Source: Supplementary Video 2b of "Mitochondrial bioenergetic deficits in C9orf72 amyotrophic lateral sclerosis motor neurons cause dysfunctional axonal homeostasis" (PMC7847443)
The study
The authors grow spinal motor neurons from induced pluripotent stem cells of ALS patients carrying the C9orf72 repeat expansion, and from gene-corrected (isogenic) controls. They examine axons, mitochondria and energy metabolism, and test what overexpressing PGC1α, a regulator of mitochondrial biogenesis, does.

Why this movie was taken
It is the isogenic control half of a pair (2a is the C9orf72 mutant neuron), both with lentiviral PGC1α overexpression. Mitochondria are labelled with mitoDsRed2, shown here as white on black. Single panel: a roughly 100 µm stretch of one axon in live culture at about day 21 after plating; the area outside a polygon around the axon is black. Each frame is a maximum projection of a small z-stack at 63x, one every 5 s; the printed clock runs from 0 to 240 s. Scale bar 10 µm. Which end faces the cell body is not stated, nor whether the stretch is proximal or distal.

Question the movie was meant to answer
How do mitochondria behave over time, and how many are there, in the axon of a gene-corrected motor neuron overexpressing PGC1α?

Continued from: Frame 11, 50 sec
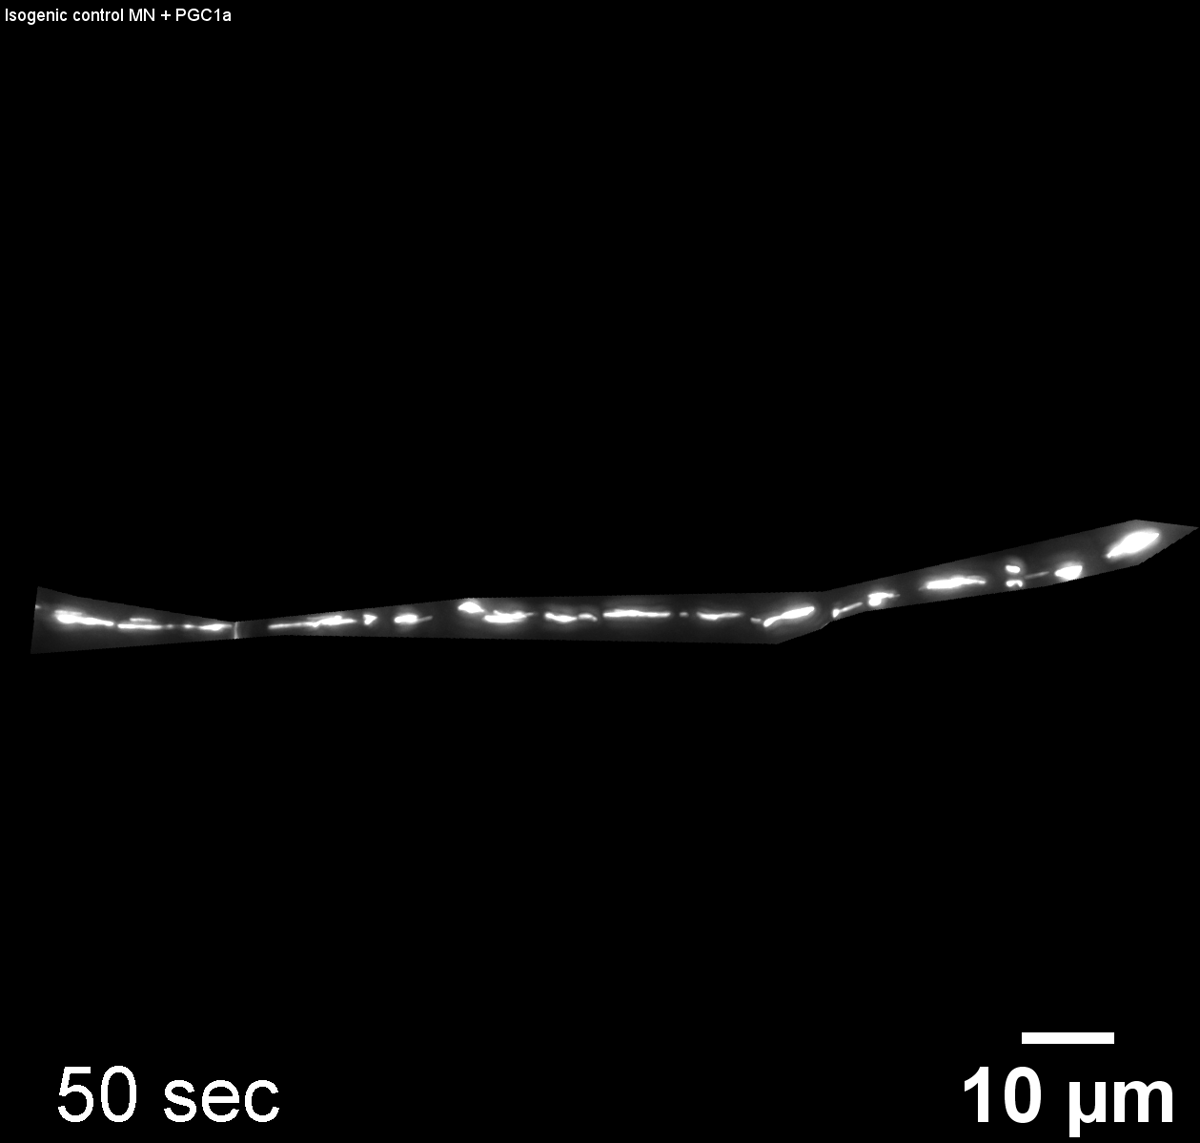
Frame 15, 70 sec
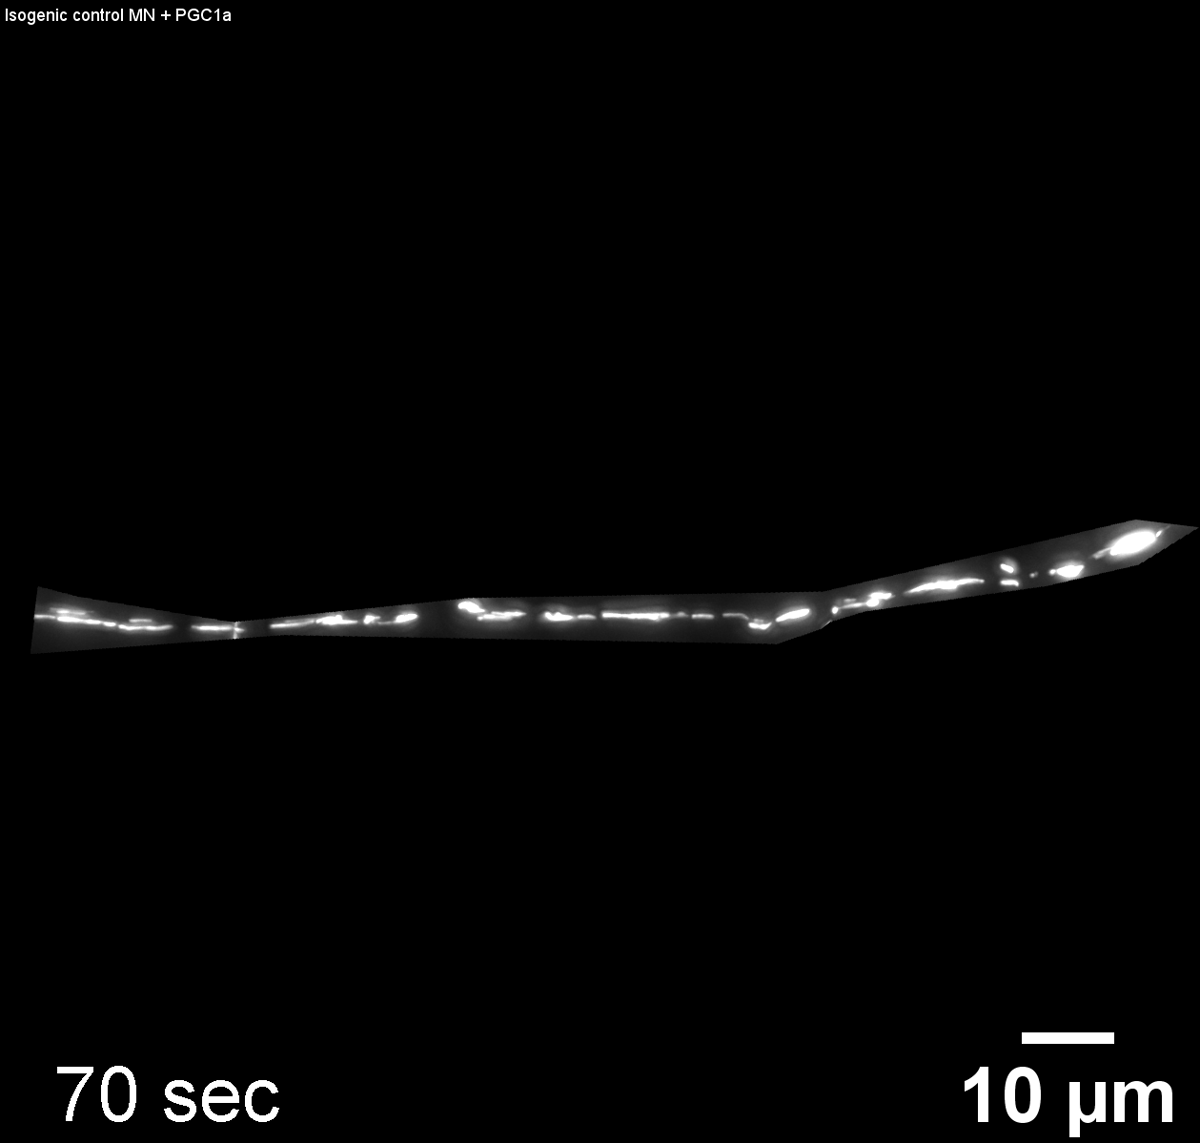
The axon keeps sending thin mitochondria along the same far-end route, now apparently a third time, while its large resident bodies stay put. The earlier filament reaches the pair by 55 s and has passed it by 60 s. Behind it, a fresh tail grows inward from the largest body, lies in the next gap at 60 s, merges with the compact body at 65 s and is probably the small dot just beyond it at 70 s. That is about 7 µm in 10 s, slower than the previous run but still motor-like. Repeated use suggests a shared microtubule track. Thin mitochondria also occupy the mid-axon gap at 55–65 s and have cleared it by 70 s.

At the bend, the hooked mitochondrion and the thick body part by 55 s and remain apart, so their joined profile was probably overlap or brief contact, not stable fusion. The adjacent midstretch rod shortens while a separate thin segment appears between it and the hook, by fission or by overlapping organelles sliding apart.

In the long chain, the swollen outermost body thins back to parallel strands as a thin strand appears at the very edge of the imaged stretch by 55 s and stays. The mitochondrion that swelled it may have run on and stopped there, although entry from beyond the edge would look the same.

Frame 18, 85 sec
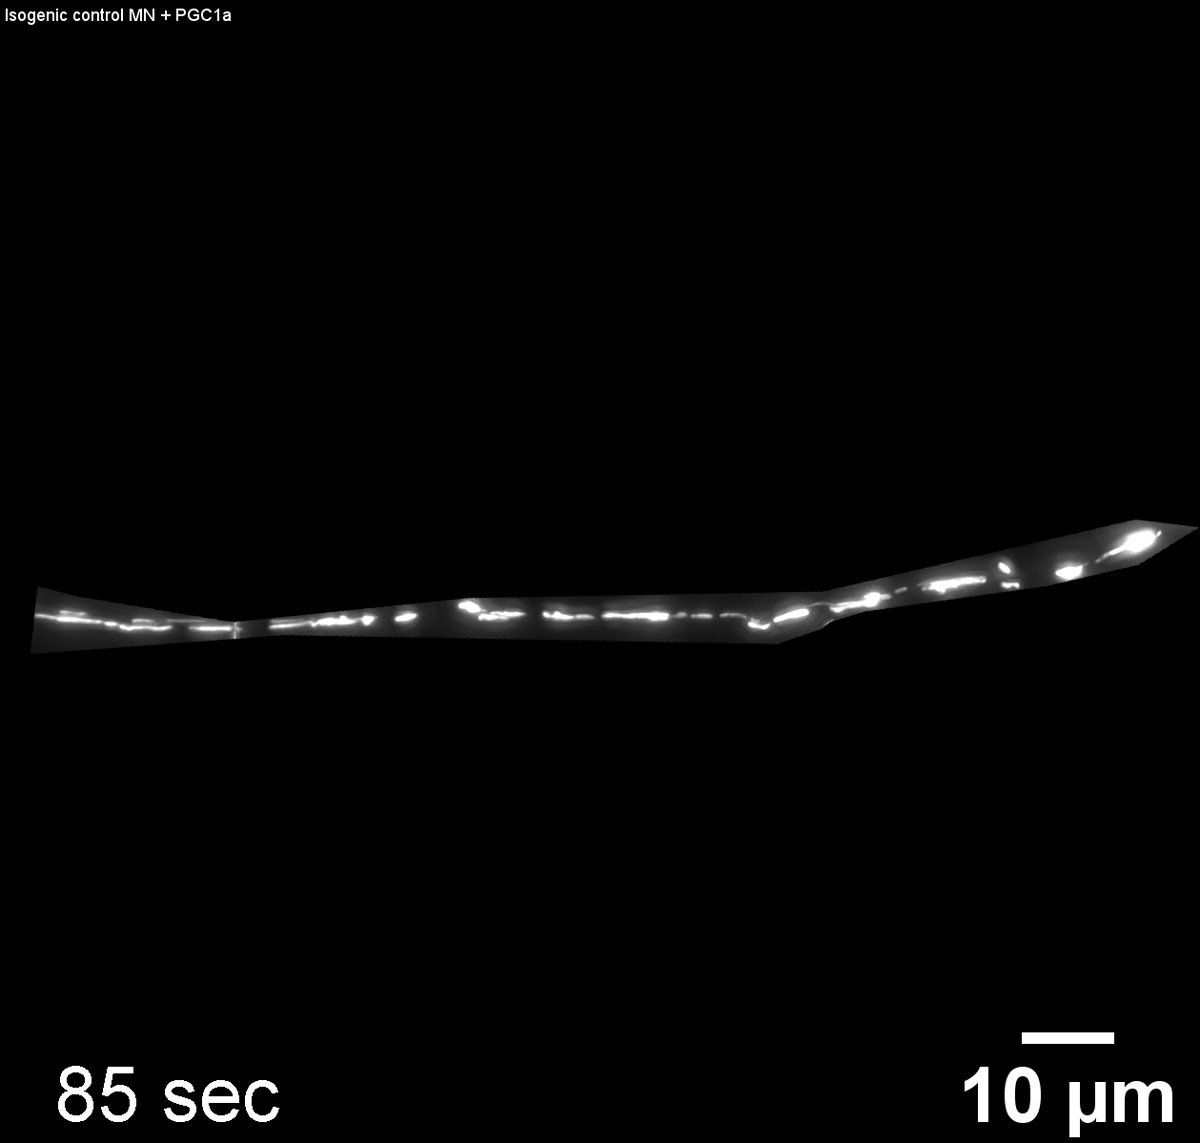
The axon now carries thin mitochondria both ways. At the far end, a fourth one follows the usual route: the largest body's inward tail becomes a filament bridging to the compact body by 75 s, stretches across the pair by 80 s, and has left that gap by 85 s as the neighbouring long rod thickens. If it is one organelle, it covers 8–9 µm between 75 and 80 s, about 1.7 µm/s, while the pair and compact body stay put. That fits motors carrying cargo around anchored mitochondria.

In the long chain, a thin strand runs the opposite way. It lies alongside the outer half at 80 s and bridges the chain's empty gap at 85 s, about 8 µm nearer the largest body. At roughly 1.6 µm/s, this is the first clear reverse run, so motors of opposite polarity probably both work in this axon.

Near the bend, a thin strand leaves the long rod at 75 s, and by 85 s a filament emerges beyond the next cluster, reaching toward the thick body. This is probably usual-direction traffic, with a short sliver left behind, paused or slower. Beyond the central stretch, a small body near the chain loses its link to its neighbour, by sliding or fission.

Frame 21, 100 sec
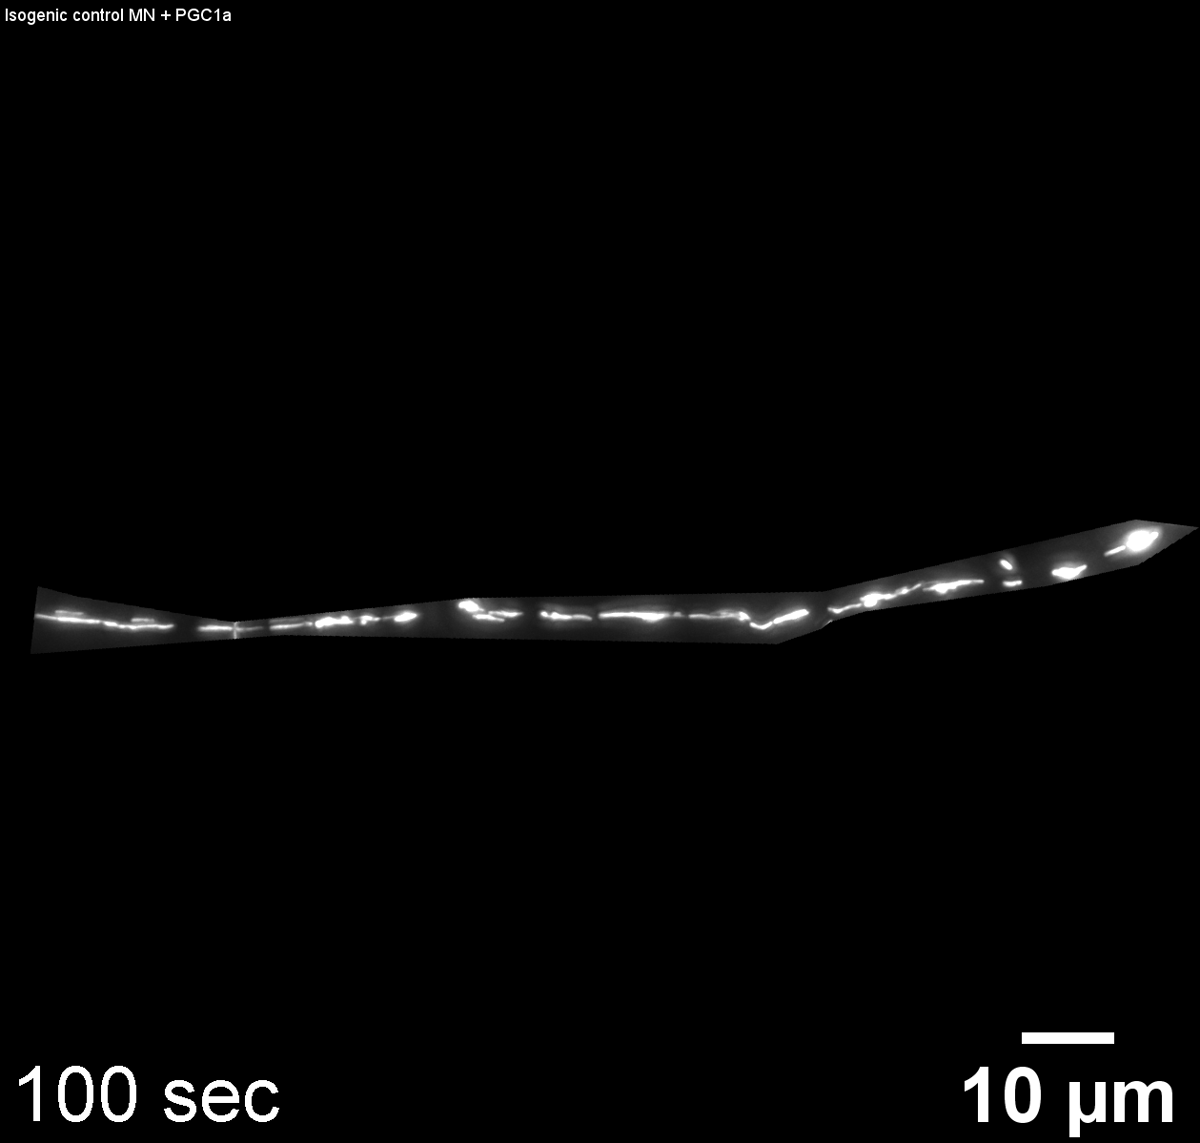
The axon carries one thin mitochondrion past the bend, the best support yet for a single organelle following the route away from the largest body. The filament that was approaching the thick body at 85 s lies alongside it at 90 s and beyond the hooked neighbour at 95 s, about 9 µm in 10 s. It then slows among the short mid-axon mitochondria, joining their profiles to the hook by overlap or contact. The bend's residents hold position, so the thick body is not an obstacle.

Behind it, thin material leaves the long rod by 90 s and spans the gap to the next cluster, but is still there at 100 s, probably paused; motor-driven runs are often interrupted. The reverse traveller in the chain also slows: it gains only about 1 µm by 90 s and then fades into the resident beside it.

The largest body's tail stays put and nothing new crosses the far-end gap. Near the long chain, a faint segment enters an open gap, and the small body and its former neighbour nearly touch again, which favours sliding over fission.

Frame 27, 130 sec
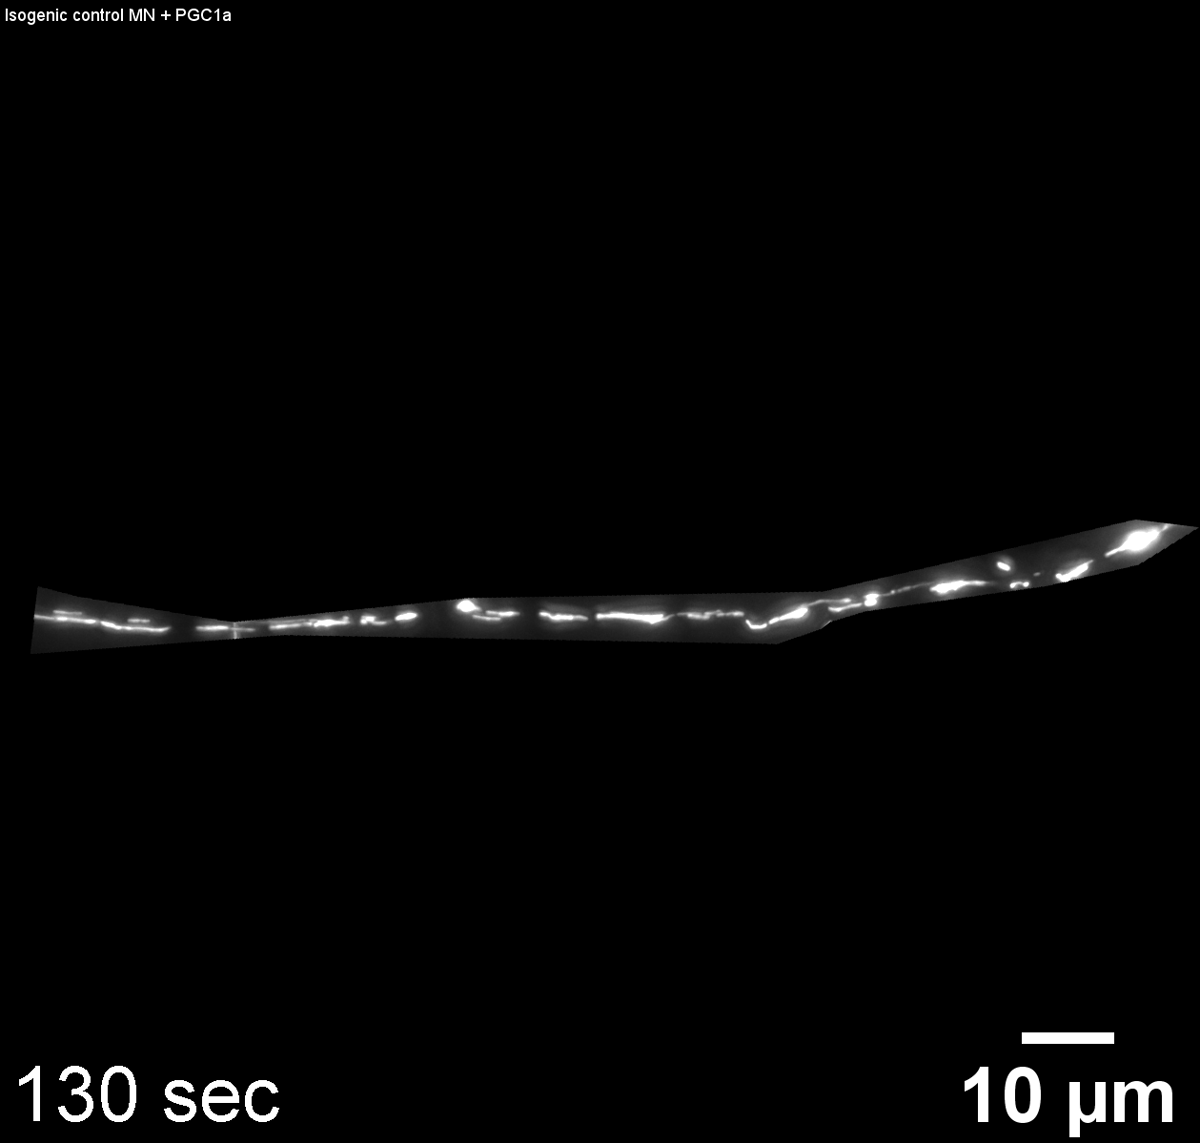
The axon resumes transport after a pause, while its larger resident mitochondria hold their places. From about 120 s a strand emerges beyond the cluster next to the long rod, and by 130 s, some 6 µm long, it reaches the thick body at the bend. The cluster it leaves is reduced to a small round body with a thin trailing thread back to the rod, as expected if passing mitochondria had been adding to its length.

Another mitochondrion crosses the mid-axon gap toward the long chain. It pokes out beyond the parallel pair's thick body at 110 s, lies alone in the gap at 115 s, and has probably reached the far side of the next small body by 125 s, about 8 µm in 15 s. At the far end, a filament again bridges the largest and compact bodies at about 110–115 s. By 130 s the compact body is longer and a small fragment lies just beyond it, so another traveller may have set out slowly, but none is traced across.

The traveller that had passed the bend creeps on among the short mid-axon mitochondria, as brightening shifts a few micrometres toward the chain by 120 s. Such pauses and slow stretches could reflect Miro-regulated motor activity or transient tethering; this label cannot show which.

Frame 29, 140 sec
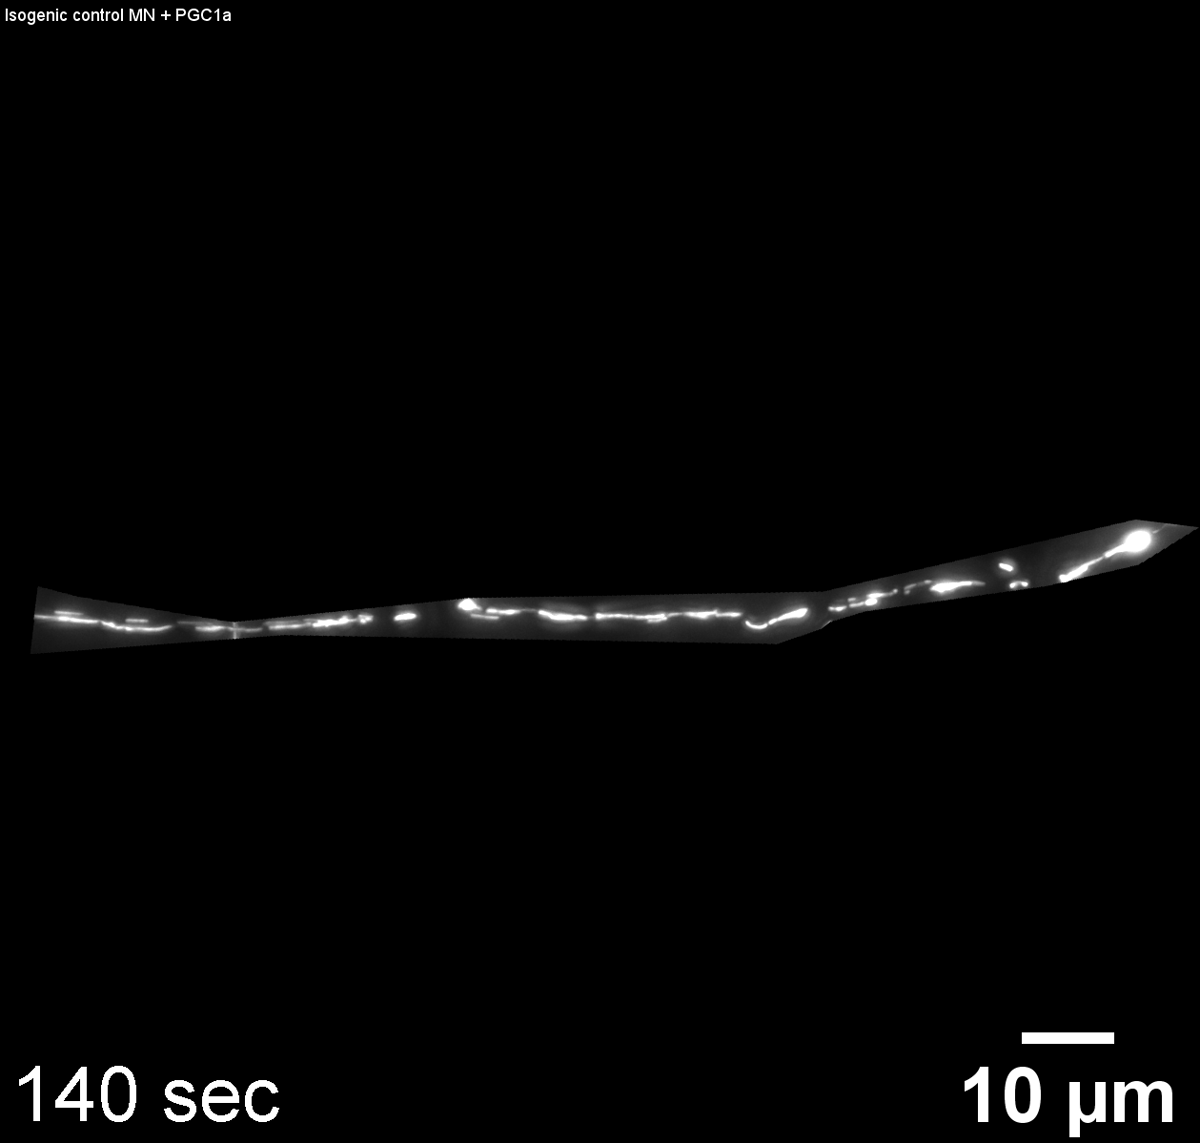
The axon carries another thin mitochondrion past its anchored residents at the bend, the second clear transit there. The strand that was approaching the thick body lies beside it and the hook by 135 s. By 140 s it has left, and the short mid-axon mitochondria look longer and brighter. If this is one organelle, it covered about 11 µm in 10 s, roughly 1.1 µm/s, again away from the largest body. It moved faster in the first 5 s than in the second, perhaps slowing where the earlier traveller did.

The central rod meanwhile thins, uncovering a short parallel segment, while its neighbour toward the long chain lengthens and thin material crosses the next gap. A mitochondrion overlapping the rod has probably moved on the same way. New bridges among these residents could be overlap or contact.

At the far end, a filament now joins the largest and compact bodies, possibly the next traveller. Near the long chain, a small mitochondrion slides against the adjacent cluster, and at 140 s a thin strand extends from the chain's inner segment into its empty gap.

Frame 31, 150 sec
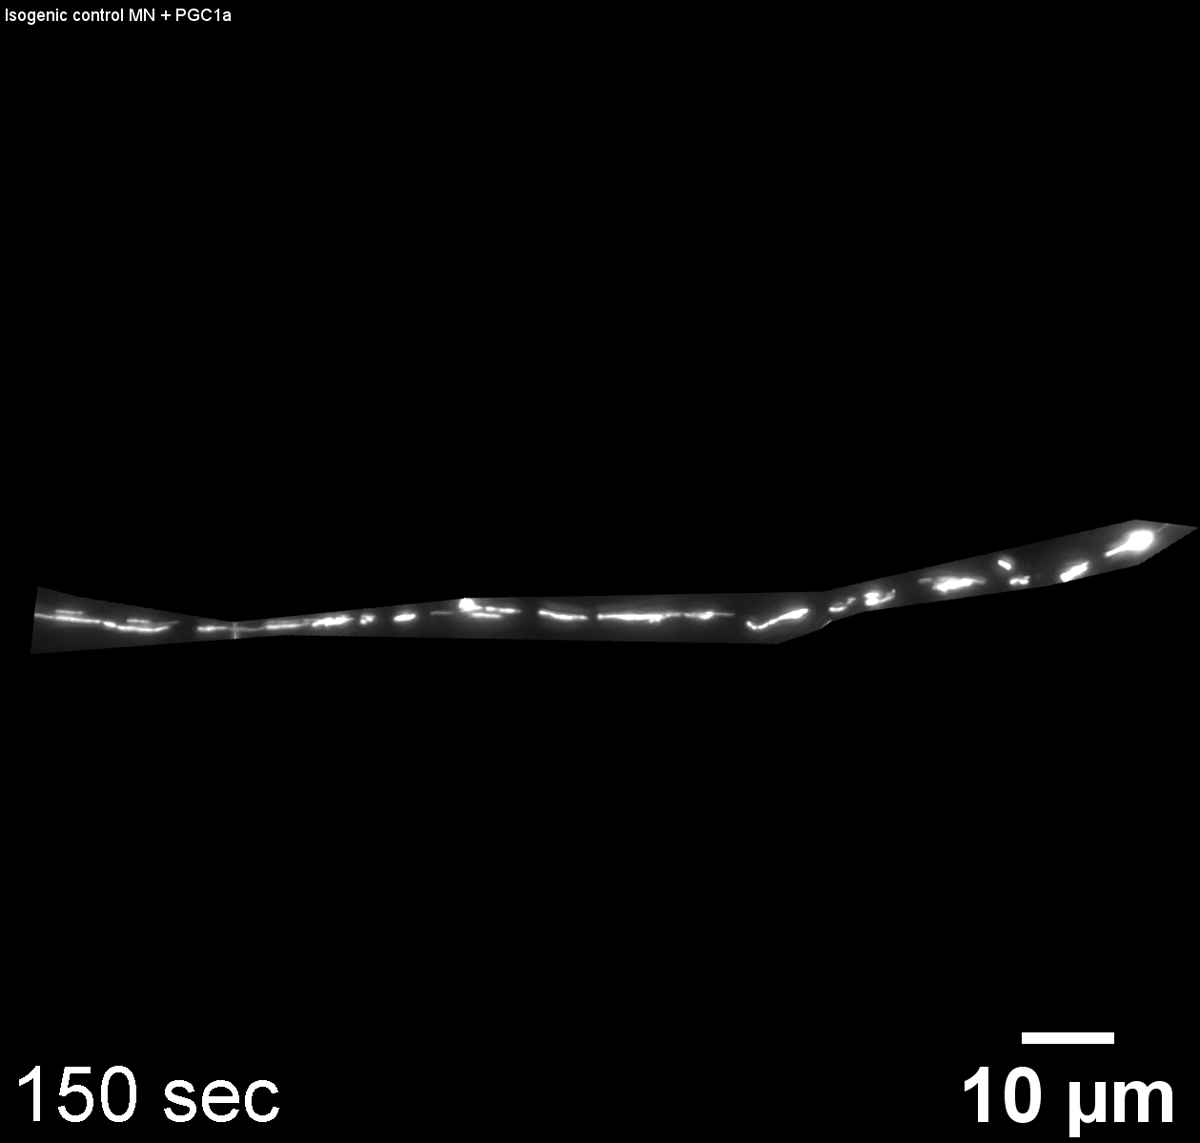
The axon now moves thin mitochondria away from the largest body in several places at once, so more than one organelle shares this direction. The filament joining the largest and compact bodies at 140 s was probably a traveller: by 145 s a filament lies beyond the compact body, and by 150 s that gap is clear and both bodies are compact again. It has perhaps reached the pair or the long rod, where overlap would hide it.

Past the central rod, the strand crossing the gap toward the long chain merges with the next parallel pair at 145 s. By 150 s a faint filament appears beyond that pair's thick body, in a previously empty gap. If this is one organelle, it covered about 8 µm in 5 s, again motor-like. In the chain's own gap, the thin strand creeps outward only 2–3 µm in these 10 s, so speeds differ widely.

The traveller that passed the bend probably now overlaps the central rod, which thickens as the mid-axon mitochondria thin. The hook and thick body have mostly looked joined since about 110 s, apart from a shallow notch. That makes prolonged contact or fusion more plausible than at 50 s, but a projection cannot tell them apart.

